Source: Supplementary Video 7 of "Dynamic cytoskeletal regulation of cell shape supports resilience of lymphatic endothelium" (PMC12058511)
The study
The authors examine the shape, cell-cell junctions and cytoskeleton of lymphatic endothelial cells in mouse skin and in culture, and test the role of the Rho GTPase CDC42.

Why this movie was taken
It is part of the optogenetic experiments. A monolayer of primary human dermal lymphatic endothelial cells carries a light-controlled tool: blue light (488 nm) recruits the catalytic part of ITSN1, an activator of CDC42, to a plasma membrane anchor (iLID). Live confocal imaging, three panels. Left: ITSN1 construct (HaloTag dye JF552), apparently shown on a purple-to-yellow intensity scale; expression differs between cells. Centre: VE-cadherin, a junction protein, labelled with a non-blocking fluorescent antibody (grey). Right: both overlaid. The blue box, when shown, marks the area scanned with 488 nm light. The clock is printed in the left panel: 2.59 s per frame, about 1 min 23 s in total. Scale bar 20 µm.

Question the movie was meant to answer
Do the cells and their VE-cadherin junctions change when CDC42 is activated locally by light, and if so how and where?

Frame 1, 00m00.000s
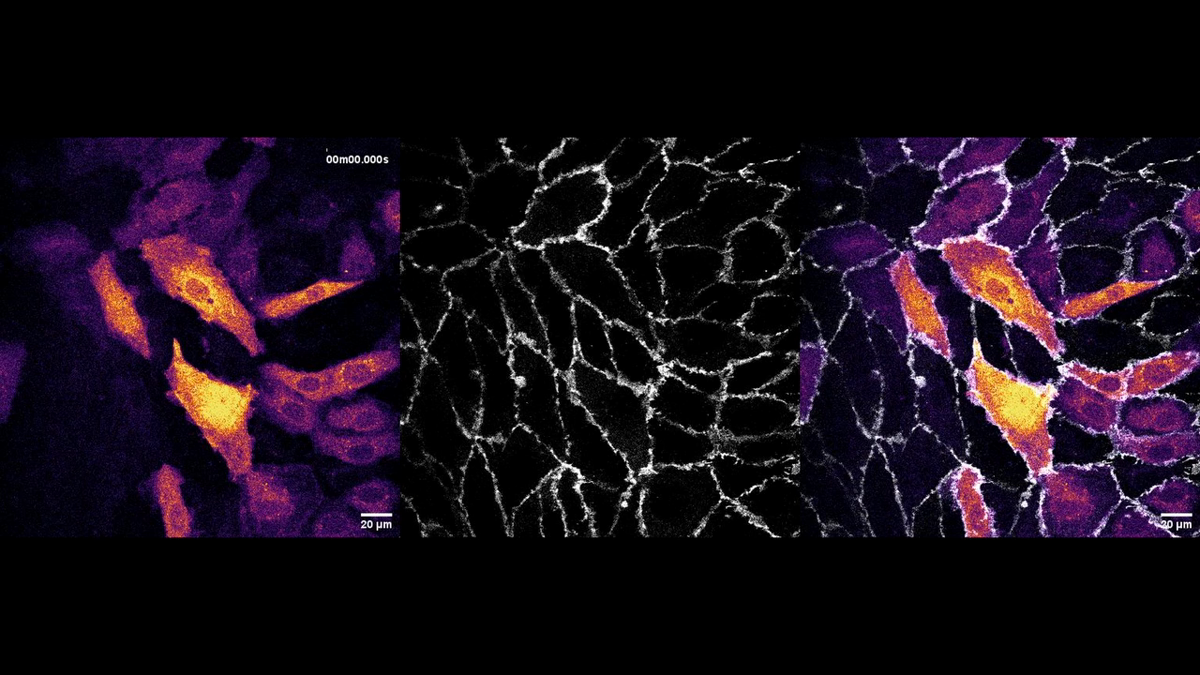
This is a confluent sheet of human dermal lymphatic endothelial cells, held together by VE-cadherin, which binds its counterpart on the neighbouring cell and couples through catenins to cortical actin. In other endothelia, CDC42 in its GTP-bound form drives actin assembly at the cell edge through effectors such as N-WASP and the Arp2/3 complex, and that actin can push membrane outward and remodel or reinforce junctions. Here the catalytic part of ITSN1, which loads CDC42 with GTP, waits away from its target; blue light should open the iLID anchor and bring it to the plasma membrane within seconds. The test is whether local CDC42 activation moves cell edges and junctions.

The system appears to be in its resting state. ITSN1 fills the cytoplasm, is strongest in the probably thicker region around the nucleus, and shows no rim at cell borders, as expected before recruitment. Its level varies widely: a few cells express it strongly, while the dark spaces between them hold weakly or non-expressing cells, since VE-cadherin outlines them too. These neighbours can serve as internal controls. VE-cadherin forms nearly continuous but finely jagged borders, so the cells are joined, probably with actin pulling unevenly on their contacts. No illumination box is shown yet.

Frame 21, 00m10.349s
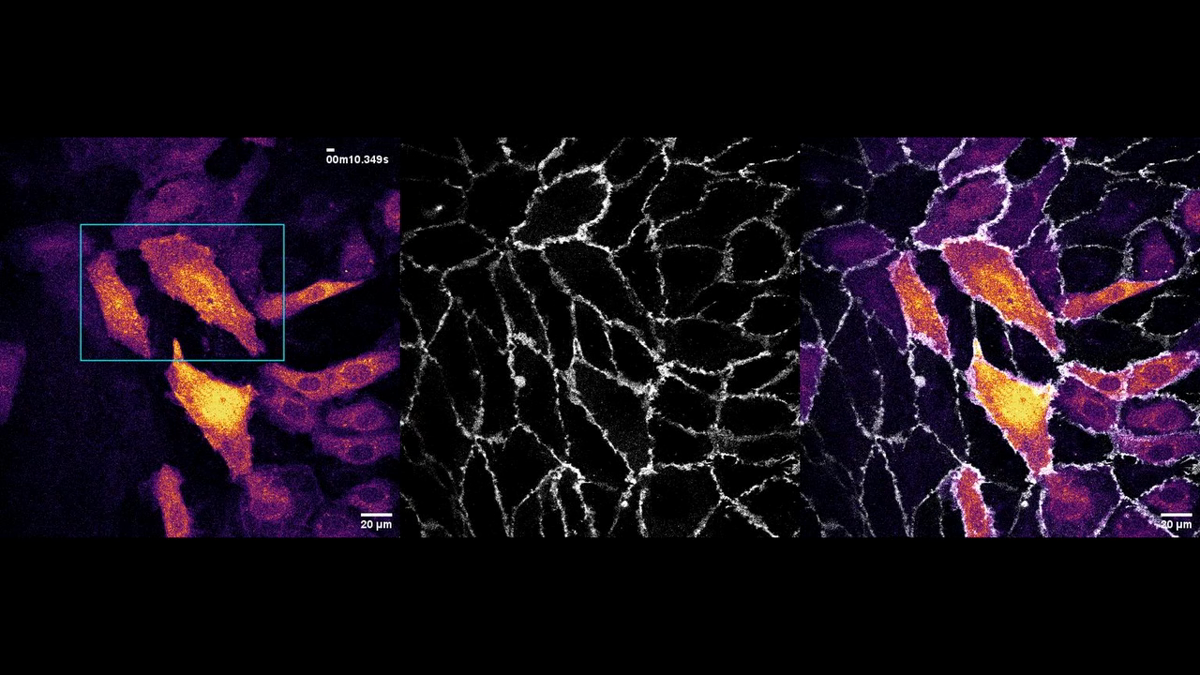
Blue light has switched on the recruitment step: ITSN1 is leaving the cytoplasm of the cells in the illuminated area, probably for iLID at the plasma membrane. The change begins with illumination, by about 7.8 s, and is clearer one time point later. In the two strongly expressing cells that lie wholly in the light, the bright pool around the nucleus fades and the larger cell's nuclear shadow loses about half its contrast, so ITSN1 becomes more even. That fits binding to the membrane above and below the nucleus as well as around it; bleaching alone should dim the cell without erasing the shadow.

Two cells straddle the edge of the light and respond only at their lit ends. An elongated cell beside the larger one loses some of its bright core there while a faint margin around that end lights up, and a weakly expressing cell near the narrower one brightens at its lit tip. The brightest cell, lit only at its tip, keeps its strong central pool. The response is therefore largely local.

CDC42 is probably starting to load GTP, though no activity reporter shows this. The elongated cell's lit end seems to reach 1 to 2 µm farther, but a thin sheet of membrane already there could simply have become visible as ITSN1 bound. VE-cadherin borders have not changed, so recruitment precedes any clear structural response.

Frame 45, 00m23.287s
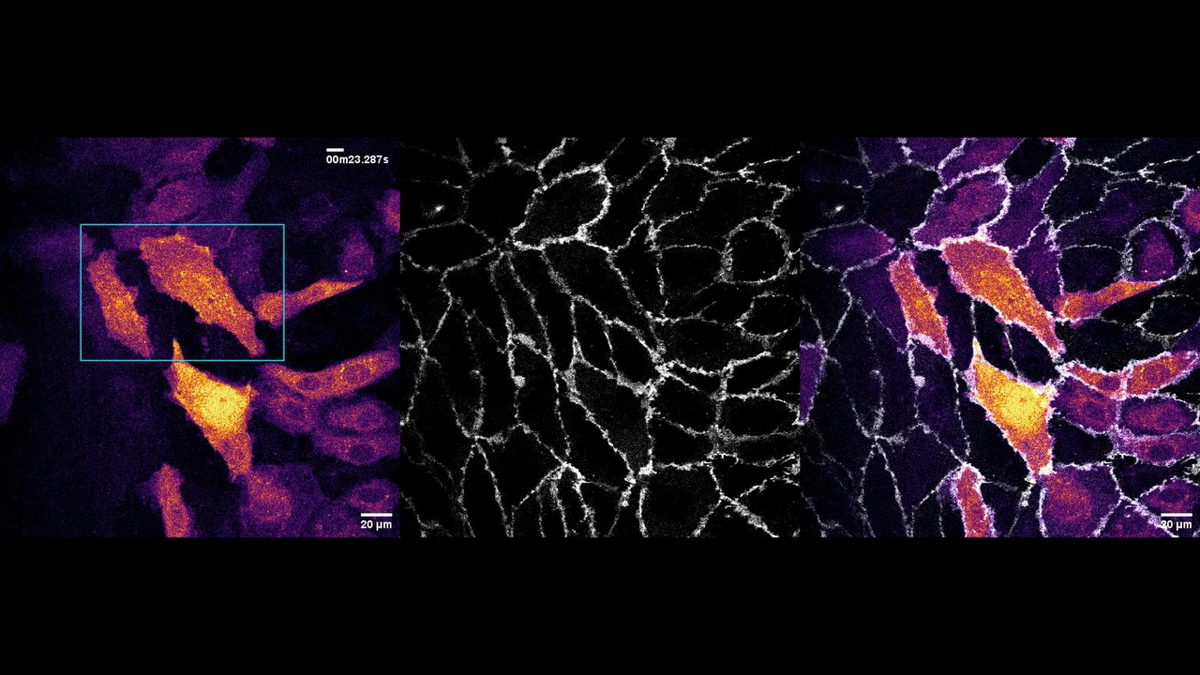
The lit cells have moved from recruitment to a first mechanical response, strongest in the elongated cell whose blunt end alone lies in the light. By 15 s ITSN1 there has overtaken the unlit body, and by 23 s the end has widened into a scalloped fan, its lower and leading margins about 3 µm farther out than at 10 s. Some of this could be thin membrane filling with ITSN1, but separate lobes have appeared. The timing suits CDC42-driven branched actin pushing out lamellipodia, although actin is not labelled. The unlit body stays narrow.

The two wholly lit cells respond more weakly. ITSN1 flattens further across them and gathers along the larger cell's broad end, while scalloped bulges of 1 to 2 µm grow on the larger cell's margin facing weakly expressing neighbours and at the narrower cell's lower tip. Their nuclear shadow has nearly stopped changing, so recruitment there is probably near a plateau.

VE-cadherin borders stay continuous and in place. At the elongated cell's end ITSN1 now lies on both sides of the VE-cadherin line, so membrane has probably slid over or under the neighbours while contacts hold. The brightest cell, lit only at its tip, keeps its central pool and outline.

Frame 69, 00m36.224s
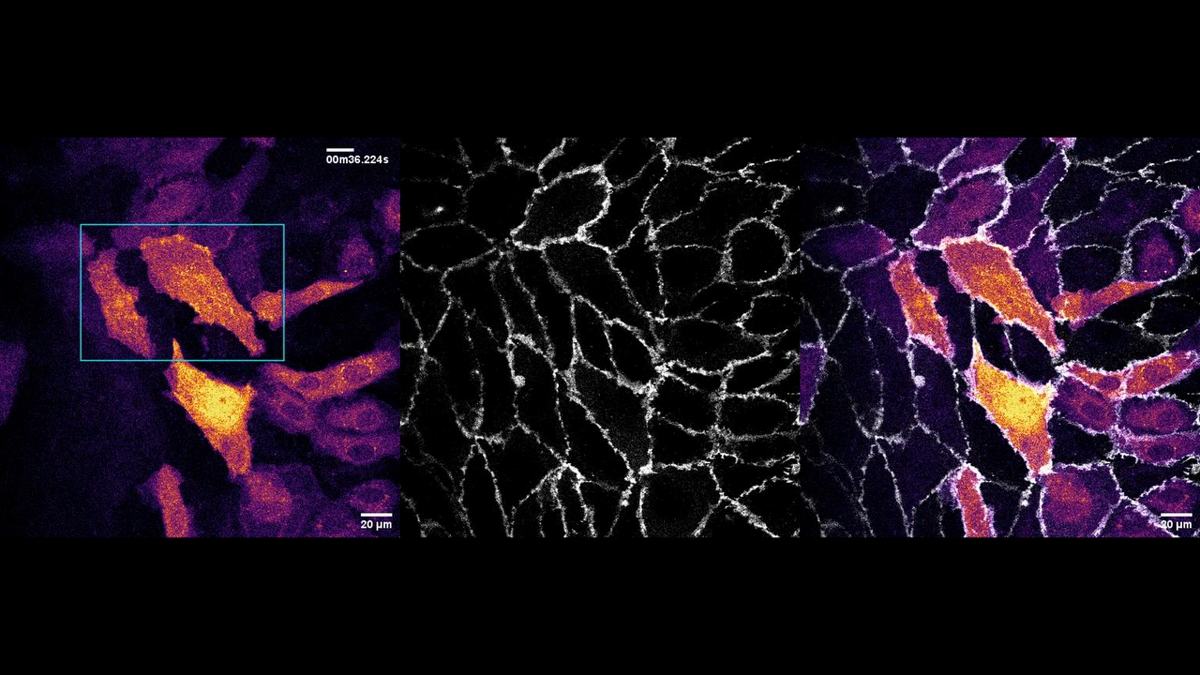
The lit cells keep protruding locally, which strengthens the reading of real spreading. The elongated cell's lit end leads: its fan gains a further 1 to 1.5 µm at its lower and leading margins, divides into rounded lobes, and still collects a little more ITSN1 relative to its unlit body. In the two wholly lit cells ITSN1 hardly redistributes further, so recruitment looks near its plateau there, yet the narrower cell's lower tip still widens by about 1 µm and the larger cell's spur by about half that. Growth after recruitment has levelled off is hard to explain by membrane simply filling with ITSN1; it fits edges being pushed out, probably by branched actin downstream of CDC42.

The lobes occupy separate stretches of edge, and the narrower cell's lobe facing the larger cell barely moves in this interval, so ITSN1 spread across a whole cell does not produce uniform advance. Local differences in actin tension or adhesion may decide where the edge yields.

VE-cadherin borders remain connected and do not follow the fronts; part of the line still crosses the elongated cell's ITSN1-rich end. The lobes probably slide over or under their neighbours, although this view cannot resolve which. Expressing cells outside the illuminated area keep their outlines, supporting a local response.

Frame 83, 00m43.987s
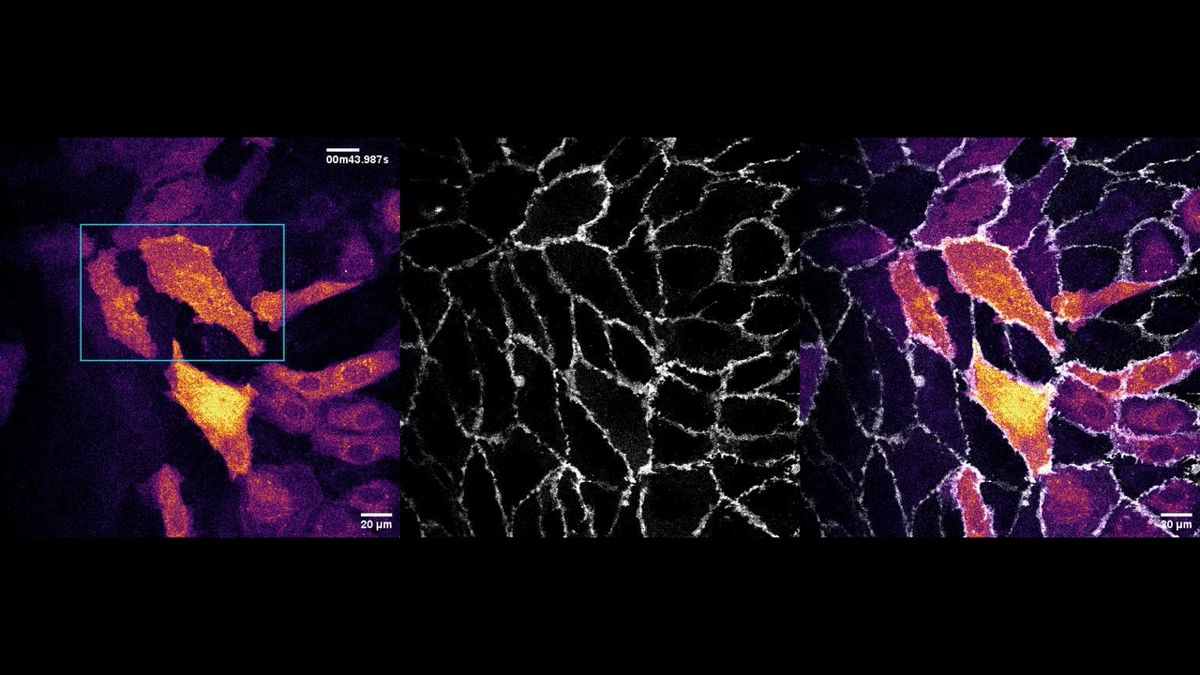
The lit cells are still advancing at selected edges rather than merely holding. The narrower cell's lower tip broadens by about another micrometre and the elongated cell's lowest lobe extends by a similar amount, while the larger cell's spur and the narrower cell's lobe facing it change little. None clearly retracts, whereas ruffles often fold back within tens of seconds. Sustained CDC42 activation probably keeps actin assembling beneath them while membrane tension and attachment to neighbours limit their advance.

ITSN1 barely redistributes in the two wholly lit cells, but the elongated cell's lit end keeps gaining relative to its unlit body. A half-lit cell can go on feeding its lit membrane from the cytoplasm outside the light, which probably explains why it has not levelled off.

VE-cadherin borders stay continuous and nearly fixed. At the elongated cell's end the lobes extend several micrometres past the VE-cadherin line into space occupied by neighbours, supporting overlap rather than the junction itself being pushed outward, though the optical resolution in depth leaves this open. Cells outside the illuminated area show no comparable new lobes.

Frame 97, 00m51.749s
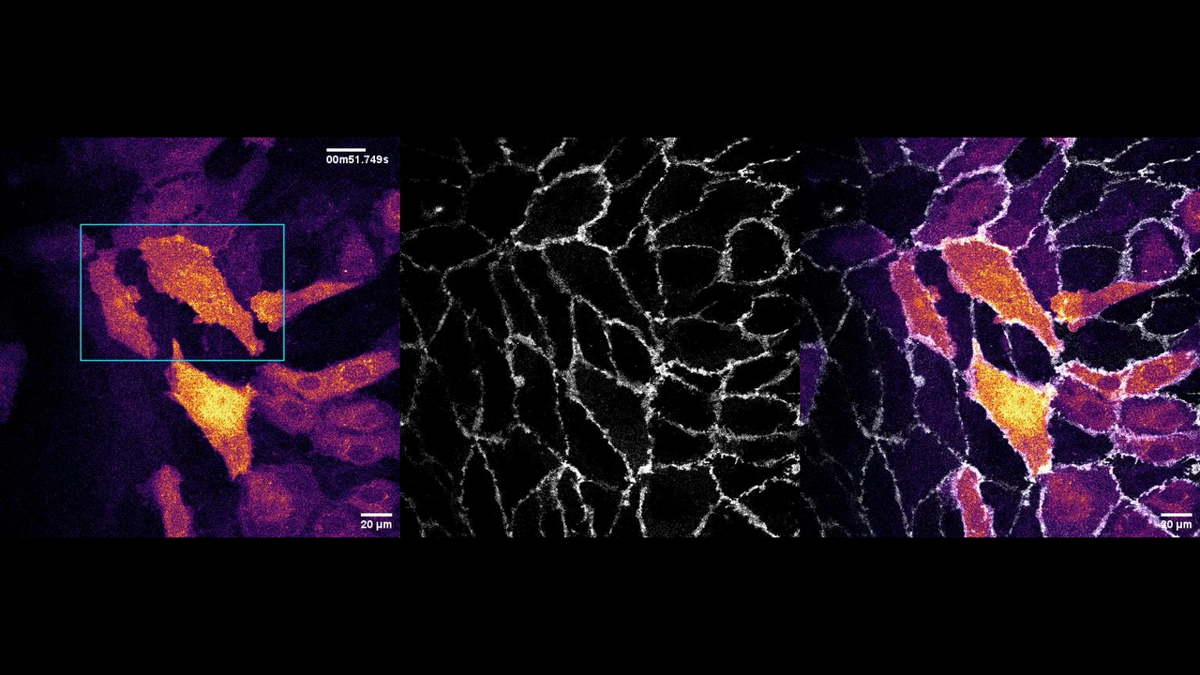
The illuminated cells are still advancing, but more slowly. Most lobes gain half a micrometre or less, close to the limit of what can be distinguished from noise, including the narrower cell's lobe facing the larger cell. None collapses, so CDC42-driven actin assembly probably still supports them. The elongated cell's fan is the exception in one place: close to the larger cell's tip, beside its first lower lobe, a stretch of edge that was quiet until about 36 s is beginning to move outward.

The two cells straddling the light show how local the signal stays. ITSN1 in the elongated cell's lit end is now nearly one and a half times that in its unlit body, and the weakly expressing cell keeps a similar enrichment at its lit tip. The elongated cell's unlit body has dimmed since illumination, while unlit neighbours have not, so the lit end is probably drawing on a shared cytoplasmic pool. Membrane-bound ITSN1 appears to stay close to the light, probably because diffusion in the membrane is slow and iLID releases its partner in the dark with a half-time of about 20 s, as measured in HeLa cells (PMC10393062).

VE-cadherin borders remain continuous, with no clear displacement, so protrusion continues without visible loss of contacts.

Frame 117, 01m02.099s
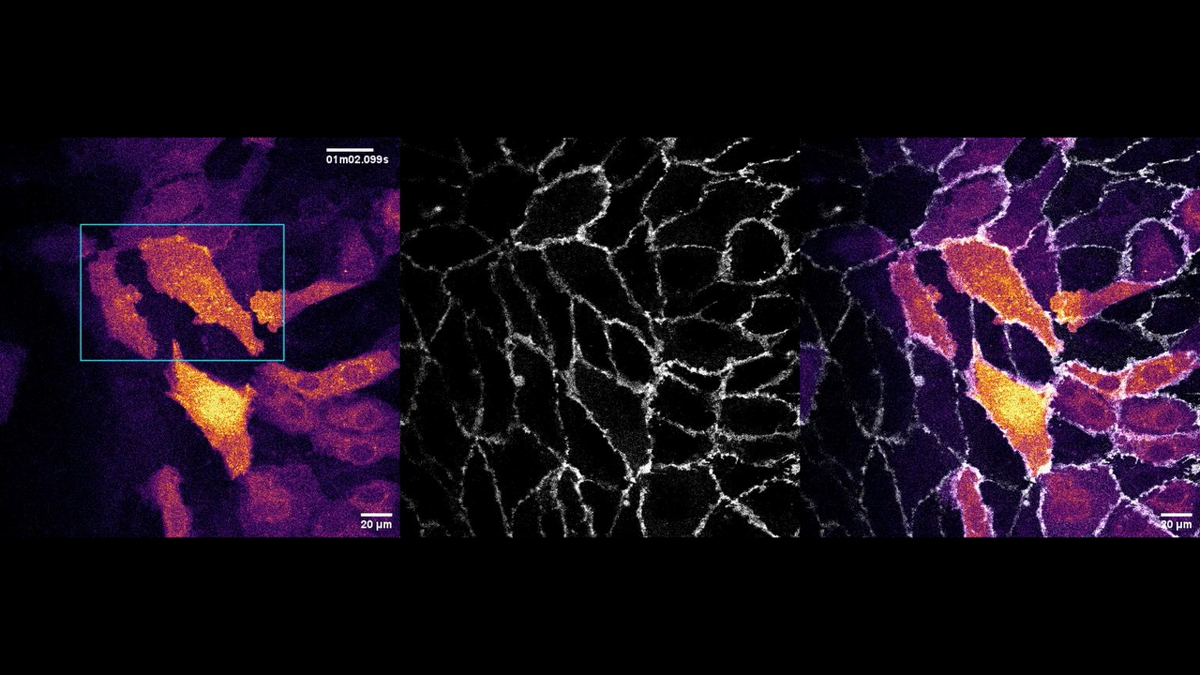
The illuminated cells continue to spread slowly through local lobes, with no sign yet that they exhaust or reverse the response. The narrower cell's lobe facing the larger cell, the larger cell's spur and the margins of the elongated cell's fan each gain a little more than half a micrometre. The fan's margins are broad and blunt. Such a shape fits a branched actin network pushing membrane better than filopodia, the thin spikes often linked to CDC42, but without an actin label this remains an inference. Light-recruited ITSN1 also induced extensions and cell overlap in blood endothelial cells (PMC10393062).

The elongated cell straddling the light gives the best internal comparison: its lit, ITSN1-rich end keeps a lobed, fan-like edge that is still growing, while its unlit body stays narrow and smooth. CDC42 signalling therefore probably acts on the stretch of edge where ITSN1 is recruited, not throughout the cell.

VE-cadherin borders stay continuous and nearly stationary, without visible gaps or new accumulation at the lobe fronts. About 50 seconds of recruitment has thus changed cell edges more than the junctional network.

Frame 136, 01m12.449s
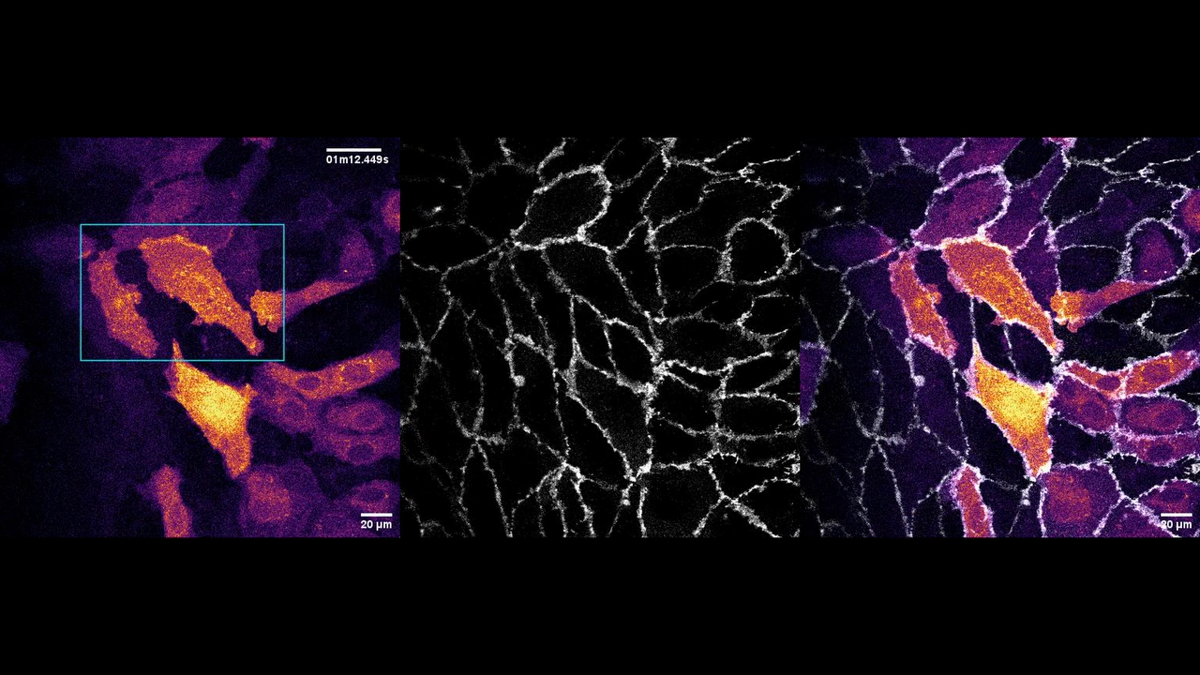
Most protrusions have nearly reached a steady state, but the elongated cell's fan is still changing shape. Its first lower lobe stops advancing, while the neighbouring stretch that began to move late gains about another micrometre and now stands as a second rounded lobe, separated from the first by a cleft. The fan's leading margin stays put or draws back slightly. Neighbouring stretches of edge in the same cell therefore advance at different times, even though ITSN1 recruitment looks steady. Recruitment probably permits protrusion, while local actin supply, membrane tension or adhesion decides where and when an edge moves.

The narrower cell's lobe holds its reach, and the larger cell's spur keeps creeping outward by about half a micrometre. In the weakly expressing cell with only its tip lit, ITSN1 has gathered into a thin line along the border, perhaps a fold or ruffle of membrane.

VE-cadherin borders keep their positions and stay continuous, without visible gaps or thickening beside the lobes. On this timescale, then, the cells extend their edges without dismantling contacts. Whether longer CDC42 activation would remodel the junctions cannot be judged after about a minute of light.

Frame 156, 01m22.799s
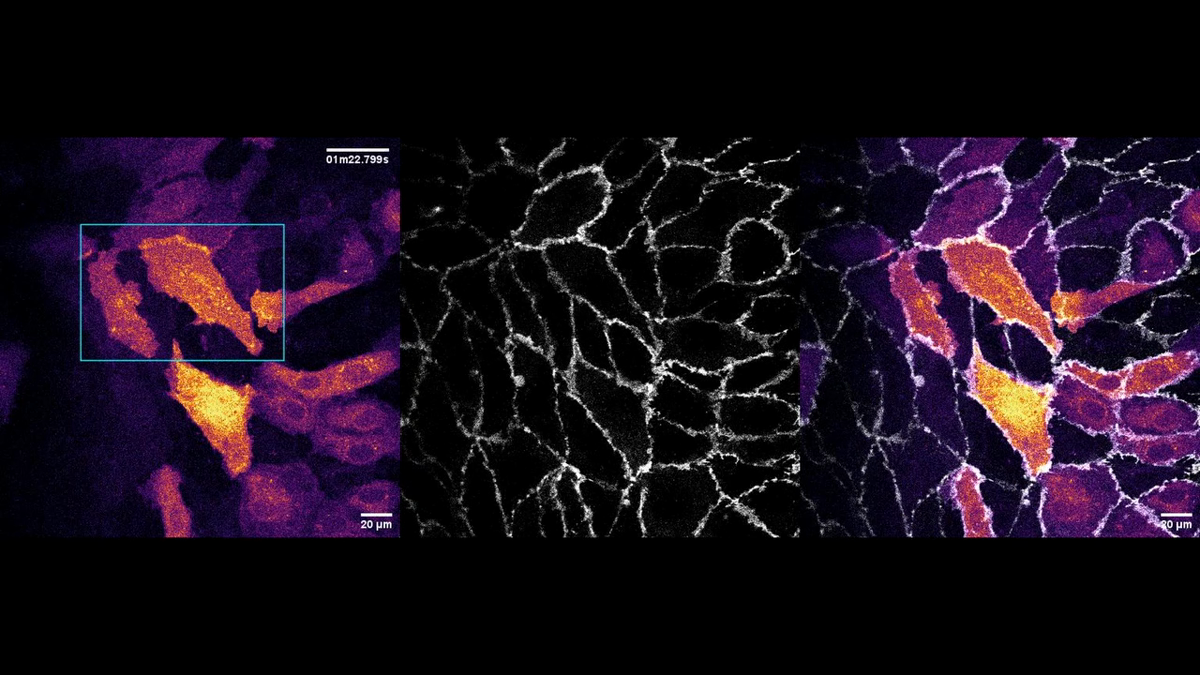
The illuminated cells end the movie holding their protrusions, with the response close to steady while the light stays on. The narrower cell's lobe facing the larger cell stays broad and blunt, the larger cell's spur keeps its reach, and only the elongated cell's second lobe still creeps outward, by about half a micrometre. No lobe collapses, so actin assembly and membrane tension are probably near balance. ITSN1 keeps its even spread. The narrower cell is dimmer than before the light, but its outline encloses about a quarter more area and its total signal has not fallen, so ITSN1 is probably spread over a wider sheet rather than bleached.

VE-cadherin borders remain continuous and shift no more than borders outside the light, even where lobes reach past them. Within about 75 seconds of light, local ITSN1 recruitment therefore accompanies local, probably overlapping protrusions without visible junction loss. That fits CDC42 acting first on the actin-driven edge, while cadherin contacts hold the sheet together. Without an actin or CDC42 activity reporter, or a dark recovery phase, the movie cannot show the intermediate steps or reversibility.

